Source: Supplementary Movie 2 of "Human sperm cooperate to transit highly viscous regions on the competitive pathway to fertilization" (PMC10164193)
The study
The authors load raw human semen (thawed donor or fresh patient samples) at the inlet of a microchannel 100 µm high, already filled with a more viscous medium, to mimic the viscosity contrasts of the female reproductive tract. They then test how sperm move, and how they behave towards each other, after passing from the seminal fluid into that medium.

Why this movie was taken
It is one of several example recordings at different viscosities. Here the medium is 40 cP (5% polyvinylpyrrolidone in PureSperm medium). Images are grayscale, single panel, with no fluorescent marker described for this movie; the assay was imaged on an EVOS microscope at 20× after 20 min at 37 °C. The printed words "Sperm group" in the first frame are the authors' label for what they are following. Whether the sample is donor or patient is not stated. No clock or scale bar is visible in the two frames checked, playback speed is not given, and many frames of the file are duplicates.

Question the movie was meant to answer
How are the labelled sperm arranged, and how do their heads and tails move in this medium?

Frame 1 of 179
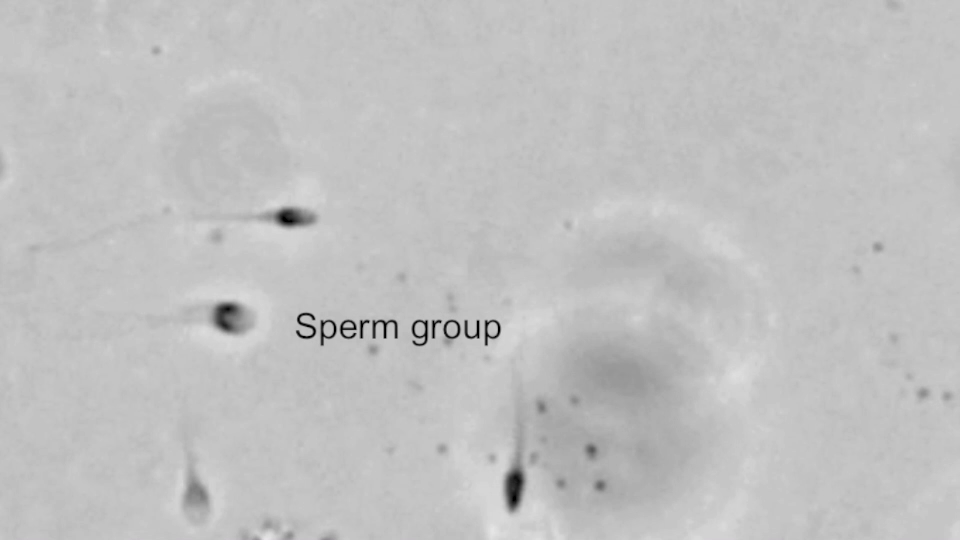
Each human sperm here is a self-propelled cell: a flattened head carrying condensed DNA and an acrosome, a mitochondria-rich midpiece, and a flagellum whose axonemal dyneins slide microtubule doublets to send bends toward the tip. At this scale viscosity overwhelms inertia, so a sperm advances only while its flagellum keeps beating. In other work, high-viscosity fluids often bring out a low-amplitude beat with most curvature toward the tip and little head yaw (PMC10063217), and above about 20 mPa·s human sperm within a micrometre of a surface can swim without rolling (PMC4667638). The experiment asks whether sperm that have left seminal fluid for a 40 cP medium, closer to female tract mucus, swim alone or in company, and how they beat there.

At this moment four swimmers are visible. Two lie roughly side by side, pointing the same way a few head-widths apart. The upper has a slender head and a nearly straight proximal flagellum that curves gently farther back, consistent with damped bending. The authors' group label sits directly ahead of the lower one, whose broad, unevenly dark head could be two or more heads pressed together or overlapping, though a flat-facing or defocused single head would look similar. The other two sperm point roughly at right angles to this pair, each with its flagellum trailing away from the field's edge. One frame cannot show whether any are swimming.

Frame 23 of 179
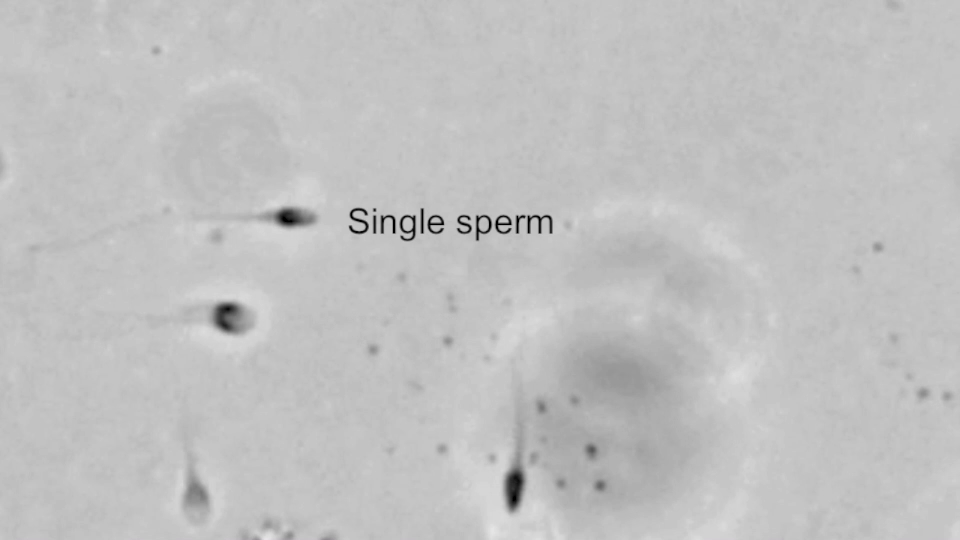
The authors now label the slender-headed cell "Single sperm", whereas the earlier "Sperm group" label sat beside its broad-headed neighbour. The comparison is therefore between one lone sperm and a broad object that is probably two or more sperm with heads pressed together or overlapping. Its wide, unevenly dark head and the faint, slightly split tail region behind it fit this, though a single defocused or flat-facing head would look similar. If they are joined, the bond could be adhesion between head membranes, perhaps through residual seminal proteins; nothing here identifies it.

No head or flagellum has changed position or shape, and the small particles are equally fixed, so this is most likely a held image for labelling. It says nothing about whether these sperm are motile, but sets up a comparison of a lone flagellum with several working together against the same viscous drag.

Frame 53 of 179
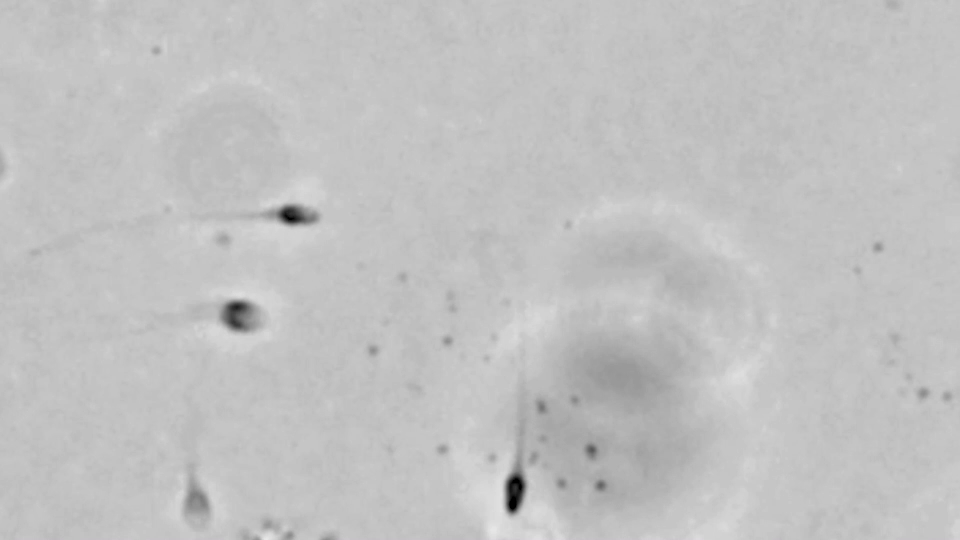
The sperm are now swimming. Each of the four heads has advanced along its own axis, two one way and two roughly at right angles, while most nearby particles stayed put, so flagellar thrust rather than flow or stage drift is moving them. The image was unchanged until just before this, which supports the held-image reading.

The single sperm's proximal flagellum stays nearly straight while its distal half has changed from a shallow wave to a smooth arc, and its head has tilted only slightly. Dynein-driven bending therefore shows mainly toward the tip, as expected when viscous drag damps the beat.

The broad-headed presumed group advanced about a fifth of a head length, more than the single cell. Pooled thrust from several flagella could explain this, but so could beat phase or differences between cells, and one short step cannot separate them. Its dark head pattern also shifted, perhaps through rolling or heads sliding together; its cell number remains unresolved.

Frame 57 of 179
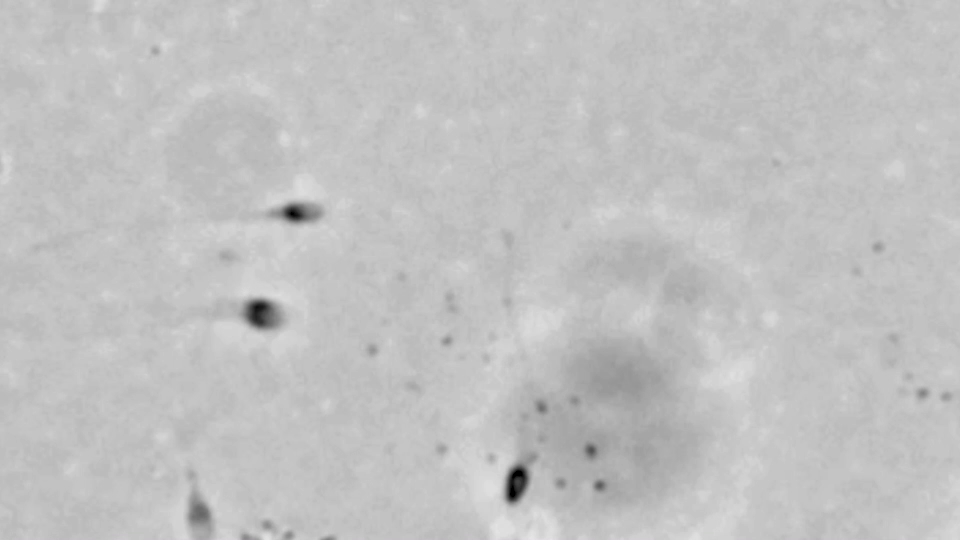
The presumed group is now clearly outpacing the single sperm. Its broad head has advanced about half a head length in two similar steps, while the single head has gained only about a tenth. Because the gap persisted through two successive steps, one favourable beat phase is a weaker explanation. Pooled flagellar thrust would fit, but so would a more vigorous single cell. The broad head travelled as one unit, so any joined cells stayed together. Its dark patch spread without a clear seam, which fits rolling or a focus change.

The single sperm's distal arc has flattened while its proximal flagellum remains nearly straight, again placing most bending toward the tip.

The sperm near the lower left advances head-first, but the dark-headed sperm beside the large rounded bodies has tilted and shifted slightly toward its own tail. My earlier statement that all four were advancing does not hold for this cell here; it may be recoiling during its beat or partly stuck.

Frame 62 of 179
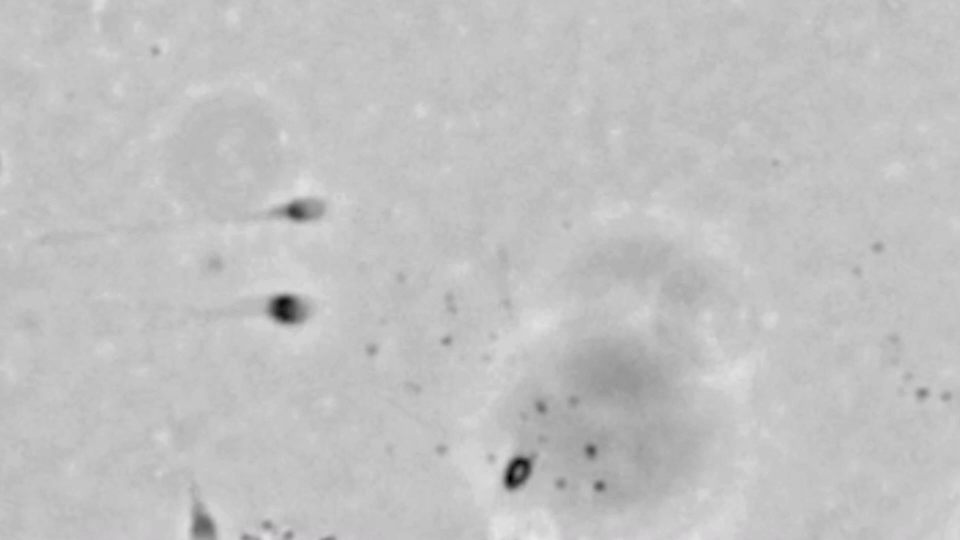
The presumed group keeps outpacing the single sperm: its broad head has moved forward about another half head length in two steps, while the single head has barely advanced. A lead sustained over four steps makes a lucky beat phase unlikely, but does not separate pooled thrust from one vigorous cell. The group's head stays one unit, and a broad, faint tail wedge behind it still cannot be resolved into separate flagella.

The single sperm mainly swings its head a few degrees, and its proximal flagellum tilts with it while the distal half is now almost straight. Its dynein-driven bending is probably yielding little net thrust at this phase.

A dark dot between the two tails moves steadily while most particles stay put. It travels the same way as the lower-left sperm and lies about one flagellum's length behind that head, so it may be that cell's flagellar tip, towed along, rather than debris in a flow. The dark-headed sperm again shifts toward its own tail as its head tilts, its outline opens into a ring and its flagellum drops out of view. Repeated retreat weakens a brief recoil; a strong beat out of the focal plane or a partial hold near the neck or tail could both do this.

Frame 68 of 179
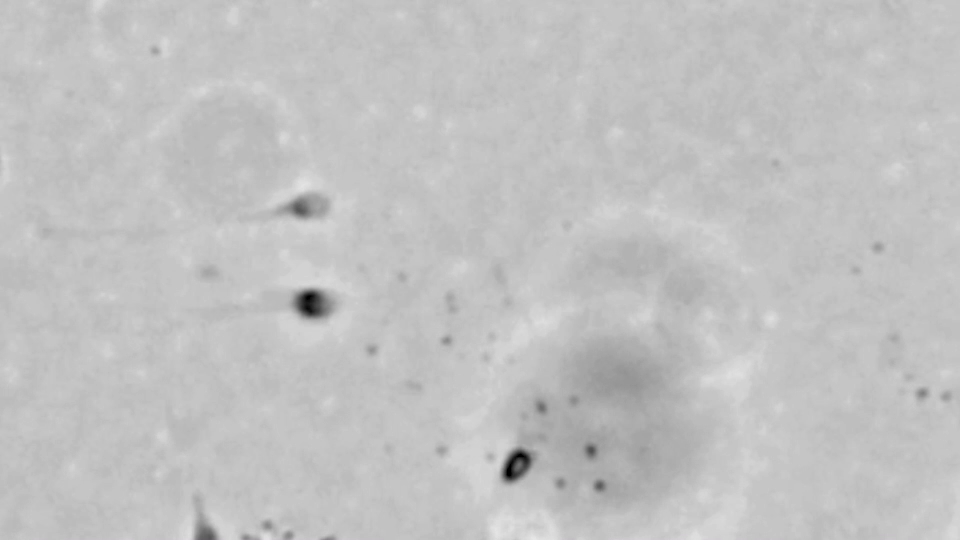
The presumed group has now caught up with the single sperm and edged past it. Its broad head gained a little over half a head length in two similar steps, against roughly a tenth for its neighbour. The even stepping implies steady thrust against viscous drag, and the head remains one unit. The tail zone is still too faint to count flagella, so cooperation remains unproven.

The single sperm is active but gains little ground: its head tips further and looks broader and paler, probably from a partial roll. Its distal flagellum, nearly straight before, now sits at an angle to the proximal part, so bending has resumed toward the tail.

The lower-left sperm swims head-first, its head now mostly out of view, and the dot between the other tails keeps following in its direction, as its flagellar tip would. The ring-headed cell keeps shifting toward its own tail, by about two-thirds of a head length in all since it began to retreat, while its head has swung through roughly 30°. With its flagellum out of view, it is probably pitching or beating out of the focal plane as it reorients; a partial hold on the tail remains possible.

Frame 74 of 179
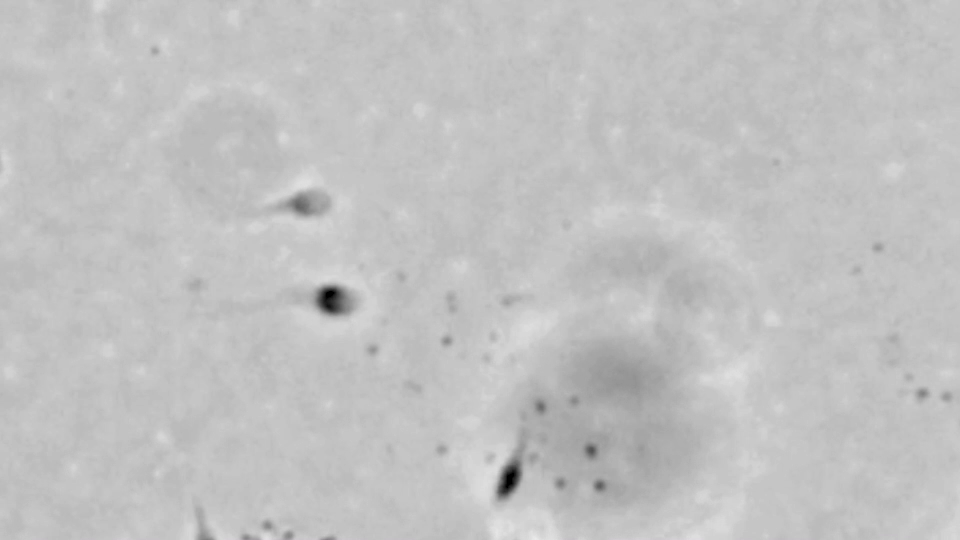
The sperm beside the rounded bodies has stopped retreating and swims head-first again: its proximal flagellum reappears behind its head, on the side next to those bodies where it lay at the start, and the head gains about a third of a head length directly away from it. A recovery this prompt argues against a firm tether. Its head changes from an open ring to a narrow, solid profile, probably because the flattened head rolls edge-on, though a change in focal depth could contribute. Rolling is therefore probably not abolished at 40 cP.

The presumed group adds another half head length in two steps and now leads the single sperm clearly. Its head still travels as one unit, but the flagellar zone looks like one faint, gently curved trail, with a short, separate upper patch close to the head; nothing yet proves more than one flagellum.

The single sperm barely advances. Its proximal flagellum remains angled and visible, whereas its distal half has faded, probably by beating out of the focal plane. The lower-left sperm's head has left the field, and the dot moving in its direction still follows.

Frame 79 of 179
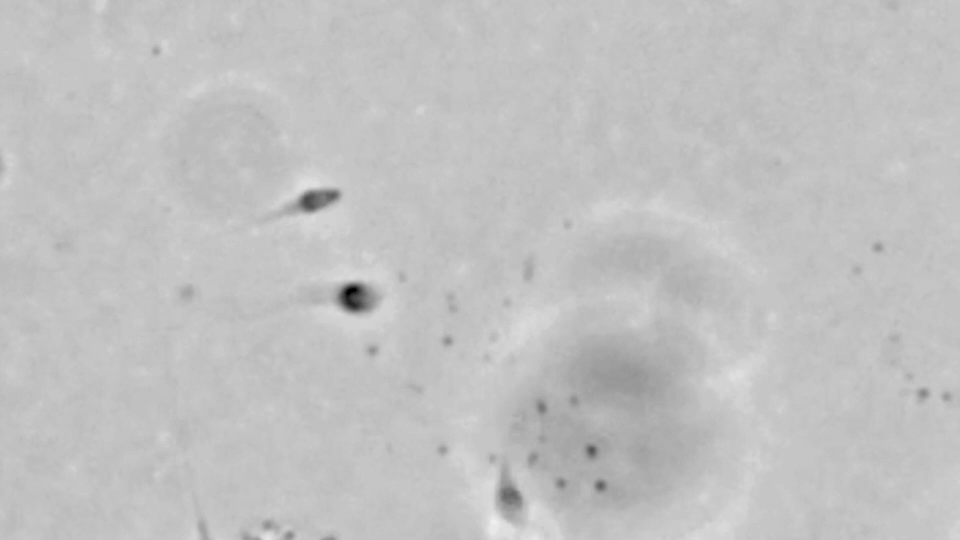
Rolling now looks like a recurring part of swimming at 40 cP. The single sperm's head turns from a broad, pale oval back to a narrow, dark profile, as it had before the broad phase. The sperm beside the rounded bodies does the opposite, opening from a narrow profile to a pale oval while its proximal flagellum swings to the other side. These opposite changes in one focal plane argue against a general focus shift, although each cell could still change depth. A flattened head turning between edge-on and face-on views would explain them, probably driven by a partly out-of-plane beat.

The single sperm gains about a quarter of a head length, more than before, so its earlier near-stall was partial or temporary. The presumed group still advances faster, about half a head length in two even steps, and its head shows no separation. Its dark patch becomes a crescent and its proximal tail zone looks broader. Two flagella, or one beating out of focus, could produce that.

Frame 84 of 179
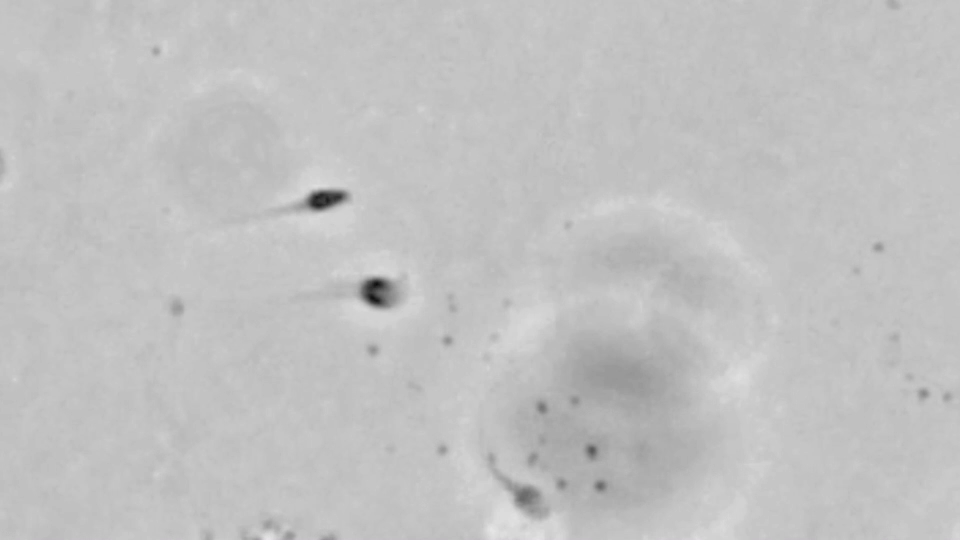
The sperm beside the rounded bodies is turning: its head swings through roughly 30° while gaining only about a third of a head length, and its flagellum goes from straight to strongly hooked about a head length behind the head. At 40 cP, dynein can therefore still bend the flagellum near the midpiece, and confinement of bending to the distal tail, as I described for the single sperm, does not hold for every cell here. This asymmetric bend probably produces the turn, perhaps helped by drag or contact near the rounded body; contact itself is not resolved.

The departed lower-left sperm leaves its flagellum behind in view: a thin, gently curved line now runs from the field's edge up to the moving dot, so the dot is that flagellum's tip rather than a drifting particle.

The single sperm keeps its straight proximal flagellum, now more nearly in line with the head, and gains about a fifth of a head length. Its head stays narrow and dark, consistent with remaining roughly edge-on.

The presumed group again advances about half a head length in two steps, so its lead persists. Its crescent now shows a small pale notch, but this shading is not a seam between heads. Its broad proximal tail zone has narrowed, which fits flagella closing together or one beating back into focus.

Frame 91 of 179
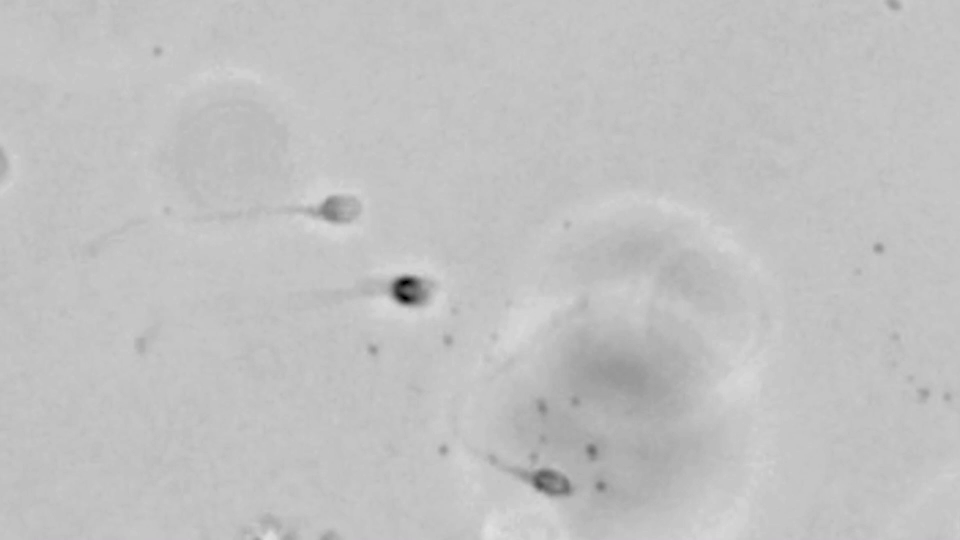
The single sperm rolls again: its head opens from a narrow, dark profile to a broad, pale oval, and nearly its whole flagellum comes into focus. The flagellum is nearly straight for most of its length, with one shallow bend toward the tip, which supports viscous damping of its beat. The cell gains about a quarter to a third of a head length.

The presumed group advances roughly 0.7 of a head length in two steps, so its lead still grows. The second step is nearly twice the first, probably a longer time gap rather than a faster beat. Its dark crescent sharpens around a pale centre, but neither separate heads nor separate flagella resolve.

The turning sperm's bend has travelled tailward: the part just behind its head straightens while the rest of the flagellum sweeps round in a wide arc, and the head swings farther and advances about half a head length. Bend propagation along the axoneme, not loss of the bend, best explains this, and the large asymmetric arc fits the turn.

The lower-left sperm's flagellar tip is now hooked and keeps moving toward the edge where its head left.

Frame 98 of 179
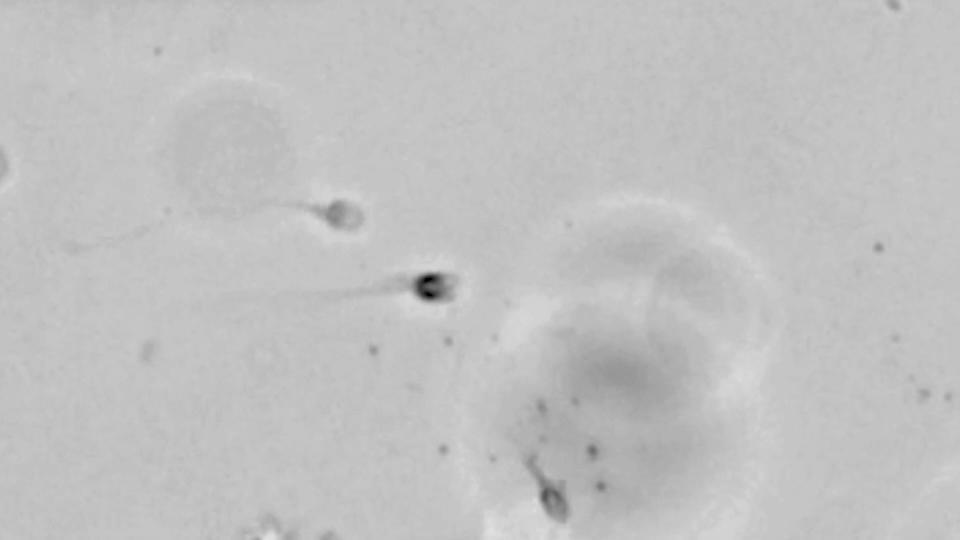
The presumed group now gives its best hint so far of being paired cells. Its dark crescent extends forward into two lengthwise bars with a paler strip between them. Two aligned heads would fit, but so would one rolled, defocused head. A sharper tail line joins a fainter upper edge just behind the head, but the group is passing over a stationary particle there, so that edge is weak evidence for a second flagellum. It gains just over half a head length in two steps, still as one unit and with little head swing.

The single sperm gains only about a tenth of a head length. Its head tips toward the group and its proximal flagellum, straight at first, arches just behind the neck, so bending reaches nearer the midpiece than in its earlier beats. Much of this stroke probably turns the head rather than propelling it.

The sperm beside the rounded bodies swings back by roughly 40° toward its earlier heading while advancing somewhat under half a head length, so it remains motile but follows no straight course. The departed sperm's flagellar tip keeps trailing toward the edge where its head left, still wagging sideways as its beat continues.

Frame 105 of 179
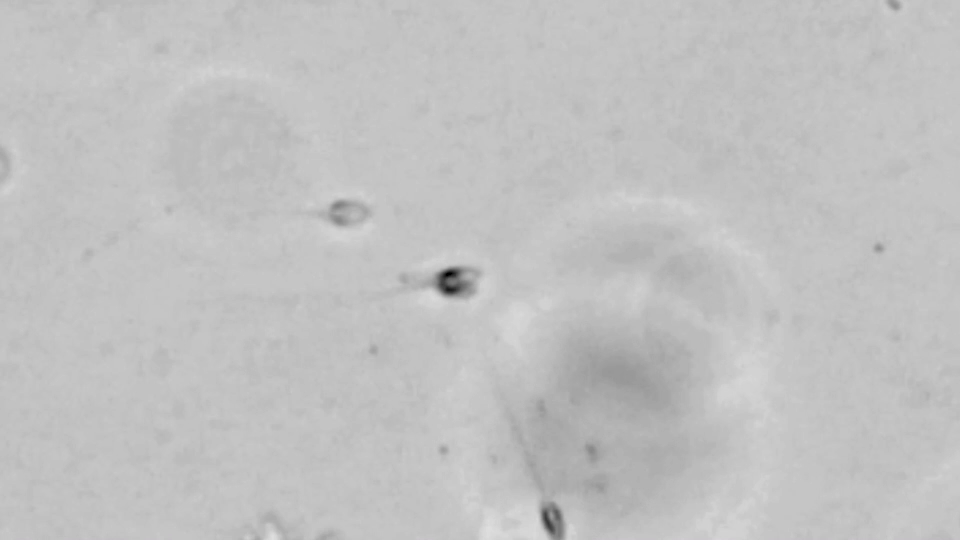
The presumed group now looks more like two joined sperm: the front of its head has two dark prongs with a paler strip between them, the upper reaching slightly farther forward. Two aligned heads would explain this, though one defocused cell is not fully excluded. The apparent short strand diverging behind the head is not good evidence for a second flagellum, because its far end is a dark particle that stays put as the group swims on; a single tail line continues behind. The group gains another half head length in two steps without its parts separating, so any attachment withstands the beat's shear.

The single sperm gains only about 0.15 of a head length. Its head levels and narrows as the arch behind the neck straightens, so that stroke mostly rocked the head. Its distal flagellum is fainter, but so are many particles, so this is probably imaging.

The sperm beside the rounded bodies extends a long, nearly straight flagellum and swims about half a head length toward the field's edge, its head narrowing as if rolling.

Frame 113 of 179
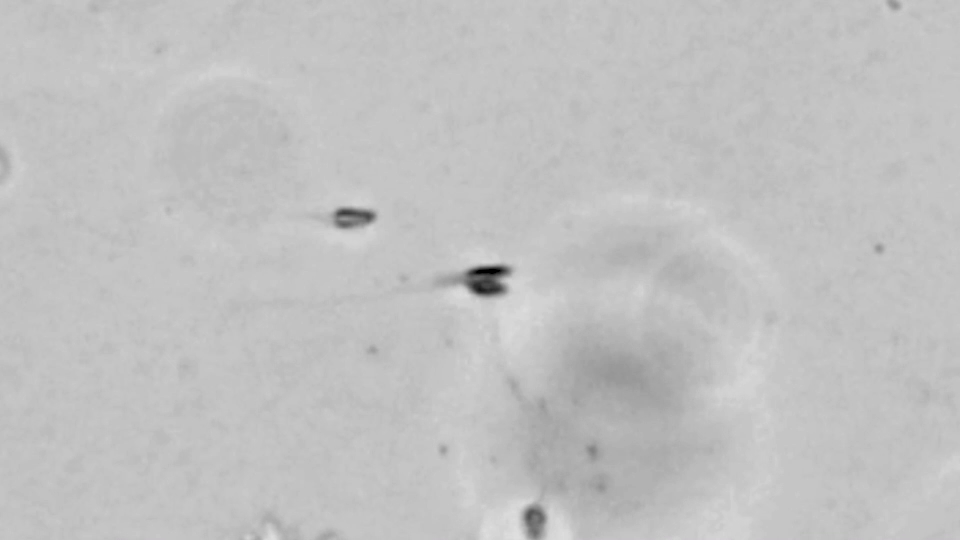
The presumed group now looks convincingly like two sperm swimming side by side. Over three fairly even steps its broad head resolves into two dark, elongated heads with a pale cleft, meeting near their necks; the upper reaches slightly farther forward. Each slender profile probably means the flattened heads have rolled toward edge-on. They share a single visible tail line, fitting closely bundled flagella, though separate axonemes are not resolved. The pair gains about 0.7 of a head length without its heads parting, so adhesion or close hydrodynamic coupling is holding it together.

The single sperm gains only about 0.15 of a head length, its head tipping, levelling, then narrowing and darkening as if rolling. The sperm at the field's edge swings its head sideways with little forward gain, its straight flagellum bending and its head broadening, so it is turning again.

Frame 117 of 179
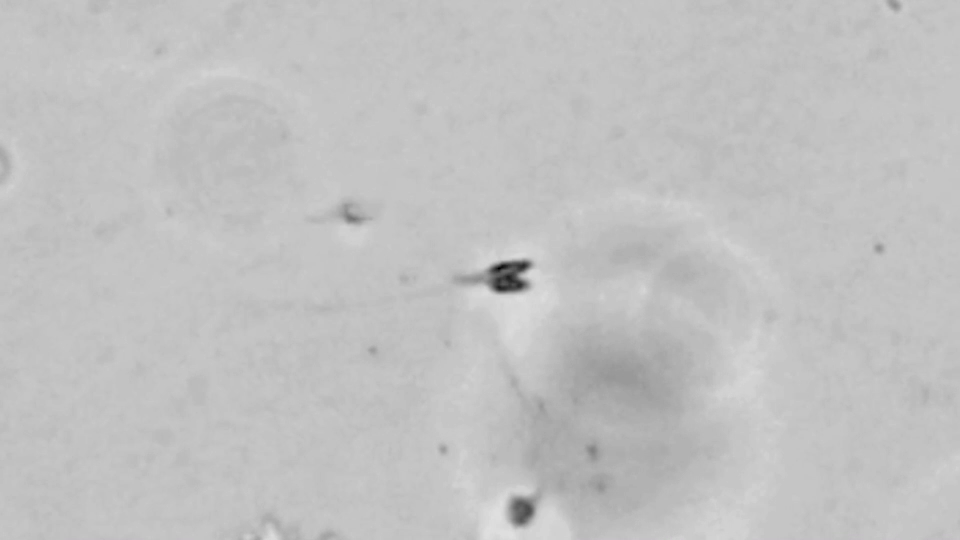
The paired sperm keep swimming as a unit, and their two heads now resolve even better. Over two even steps they gain about half a head length, while the cleft stays open at the front and the heads remain joined toward their necks. Both dark bars develop paler interiors together, so the flattened heads are probably rolling in concert, as a mechanical link would require. Close flow coupling alone seems less likely to keep them so tightly aligned. Their visible tail is still one line, so bundled flagella remain an inference.

The single sperm edges forward, then its head abruptly shrinks to a small, pale crescent without further gain. Because the nearby pair stays sharp, this is probably its own pitching or roll out of the focal plane, not shape loss.

The sperm at the field's edge swings its head sideways again, and it looks rounder. Its proximal flagellum now joins at an angle, suggesting a bend near the neck that reorients rather than propels it.

